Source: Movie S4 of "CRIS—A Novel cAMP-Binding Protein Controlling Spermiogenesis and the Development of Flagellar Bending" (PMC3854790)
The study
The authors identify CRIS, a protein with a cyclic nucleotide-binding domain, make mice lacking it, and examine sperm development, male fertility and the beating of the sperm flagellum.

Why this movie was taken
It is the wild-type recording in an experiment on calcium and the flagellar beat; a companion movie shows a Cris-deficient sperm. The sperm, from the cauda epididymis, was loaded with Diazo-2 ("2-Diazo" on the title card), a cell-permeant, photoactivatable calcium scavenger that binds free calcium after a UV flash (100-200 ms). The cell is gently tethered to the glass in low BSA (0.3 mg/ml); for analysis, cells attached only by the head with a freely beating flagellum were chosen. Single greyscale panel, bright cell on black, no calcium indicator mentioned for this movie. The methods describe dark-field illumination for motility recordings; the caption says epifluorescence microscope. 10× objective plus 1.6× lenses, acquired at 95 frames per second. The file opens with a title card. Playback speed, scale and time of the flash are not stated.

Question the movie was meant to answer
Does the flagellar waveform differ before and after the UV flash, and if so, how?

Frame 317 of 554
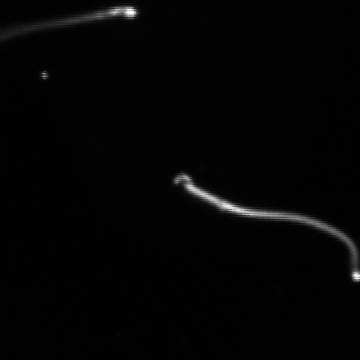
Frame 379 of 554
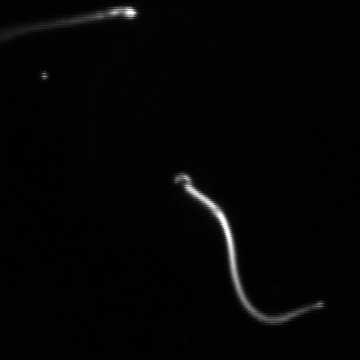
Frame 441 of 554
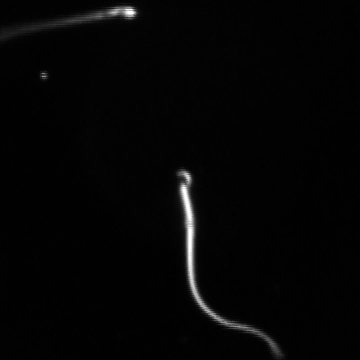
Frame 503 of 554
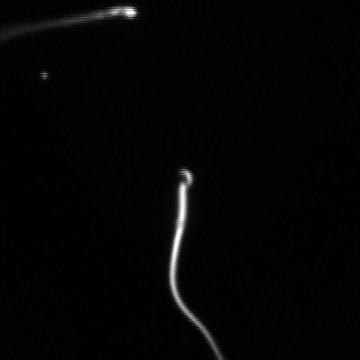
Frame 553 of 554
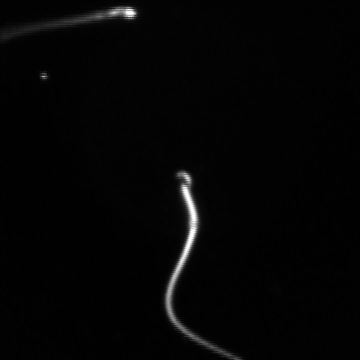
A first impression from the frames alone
After the flash the two bend directions dominate different stretches of the flagellum, and anti-hook bends seem to grow beyond the annulus. Seen: pro-hook bending sits in the midpiece and around the annulus while strong anti-hook bends occupy the principal piece (357, 371, 379, 413, 511, 539, 553), some nearly right-angled (413) or tightly hooked near the tip (385, 399, 497). In 343, 427 and 441 the basal stretch is almost straight while the distal flagellum bends. Before the flash both bend signs visibly started in the midpiece. Inference: anti-hook sliding is not abolished, but its site of growth has moved distally, so the two opposing bends may have separate, differently calcium-sensitive initiation sites. Established: CatSper is in the principal piece and a proposed calcium store is at the flagellar base, so calcium control could differ along the tail. Passive compensation by sliding displaced from the base is an alternative.

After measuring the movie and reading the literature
Lower calcium leaves a standing S-bend in sperm
After a light flash meant to remove free calcium, one mouse sperm tail was bent on average toward the head's hook near its base and the opposite way further out in 73 of 74 beat-length blocks, while its base still bent both ways in most of them.

The first reader saw bends toward the head's hook in the midpiece and opposite bends further out after the flash, and proposed that anti-hook bends now start beyond the annulus. The pattern is real in this one cell. The explanation is half right: growth of those bends has moved outward, but a full move of their starting point is not supported.

Three tests the claim needs cannot be run here: a flash without Diazo-2, local calcium removal, and more wild-type cells. Cause and mechanism are therefore untested.

I traced the flagellum and measured signed curvature. Before the flash the midpiece is on average nearly straight (-3 to -4 degrees); afterwards it holds +11 to +17, and the distal tail about -24 to -34. Both opposite bends occur in 73 of 74 beat-length blocks after the flash and 12 of 30 before. Windows pointing the same way differ equally, so viewing angle is not the cause.

Split by direction, the midpiece keeps its pro-hook extreme (+46 to +41/+44 degrees) and loses anti-hook bending (-52 to -15/-27). The distal tail does the reverse. A standing S-shaped offset with a smaller oscillation describes the same numbers.

Do anti-hook bends still begin in the midpiece? It reaches a net anti-hook bend in 65 of 74 blocks, though only 28 of 36 soon after the flash. Its curvature is not one-sided (skew -0.2 to -0.3), whereas planted losses of 75 to 100% give +0.37 to +0.54. Against this, raw anti-hook curvature is continuous only from 53-56 px in frames 256-400, and the second harmonic rises. The unchanged phase along the tail, which first looked decisive, is not: a planted complete loss leaves it unchanged.

The single Cris-deficient cell repeats the midpiece shift (61 of 64 blocks after, 2 of 15 before), but the opposite distal bend is present in only 47 of 64 and the wave's phase changes.

The paper shows calcium falling (Fig 6E) and one asymmetry angle per cell moving toward zero (Fig 6F-H). It plots no curvature along the tail. In Ciona, calcium sets bend direction while bends still start at the base (PMC10061002); static curvature plus a travelling wave is established in Chlamydomonas (PMC4924999). What is left is a regional split seen in one wild-type sperm, possibly passive, possibly already described in work my searches did not reach.

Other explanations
1. Anti-hook initiation fully displaced beyond the annulus: about 12%. For: raw onset at 53-56 px in frames 256-400 and 8 of 36 early blocks without net midpiece anti-hook bend. Against: 28 of 36 early and 65 of 74 total blocks with it; no positive skew. Partial distal shift of growth is compatible with the data.
2. Viewing angle or roll: about 4%. Against: azimuth-matched windows, constant visible length (226-231 / 223-231 px), constant hook handedness.
3. Firmer tethering: about 5%. Neck sd is already 3 deg before the flash (frames 207-231) with the mean bend still -3 deg.
4. UV or heat rather than calcium as main cause: about 10%, not testable; the paper's Fluo-8 trace shows calcium falling and partly recovering (Fig 6E).
5. Passive counterbend versus active regional calcium response for the distal part: unresolved.
6. Annulus/neck optical kinks: distort local values; the midpiece shift is seen on both sides (25-42 px -2 to +9; 44-60 px +1 to +7 deg).

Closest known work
Nearest opened: PMC10061002 (Ciona demembranated sperm): bends start at the base at low and high calcium, while calcium sets the direction of the first bend. Left as new here: in an intact mouse sperm in steady beating, opposite regional changes after a calcium-scavenger flash.
PMC3854790 (opened): same movie; whole-cell asymmetry drop only.
PMC4924999 (opened): Chlamydomonas beat as static curvature plus travelling mode; one near-constant sign, no calcium step.
PMC5680276 (opened): tethered human sperm steer by a second harmonic with small mean curvature; here mean curvature changes most, though second harmonic also rises.
PMC6357160 (opened): curvature analysis of tethered mouse sperm; no calcium step in passages read.
PMC10063217, PMC4354980 (opened by keyword): nothing matching.
Counterbend and demembranated rodent calcium-curvature work are recalled from memory; ten searches did not return them, so untested leads and a real chance of prior report.

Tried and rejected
Withdrawn from my first version: unchanged phase as evidence against distal initiation (planted case shows it cannot tell), and the claim that the waves are merely masked by an offset. Full displacement of initiation not supported. Viewing direction, smoothing, annulus kink, visible length and head clamping tested as causes and rejected. Lag correlation uninformative at about 4 frames per beat. Beat frequency not claimed: 0.25 to 0.27-0.31 cycles per frame, display rate unknown. Neck bend at 0-15 px not interpreted; it became more anti-hook at first (-23 to -35 deg). S5 does not show a constant wave: phase at 65 px is 0.18 before, 0.09-0.11 early after and 0.30 later.

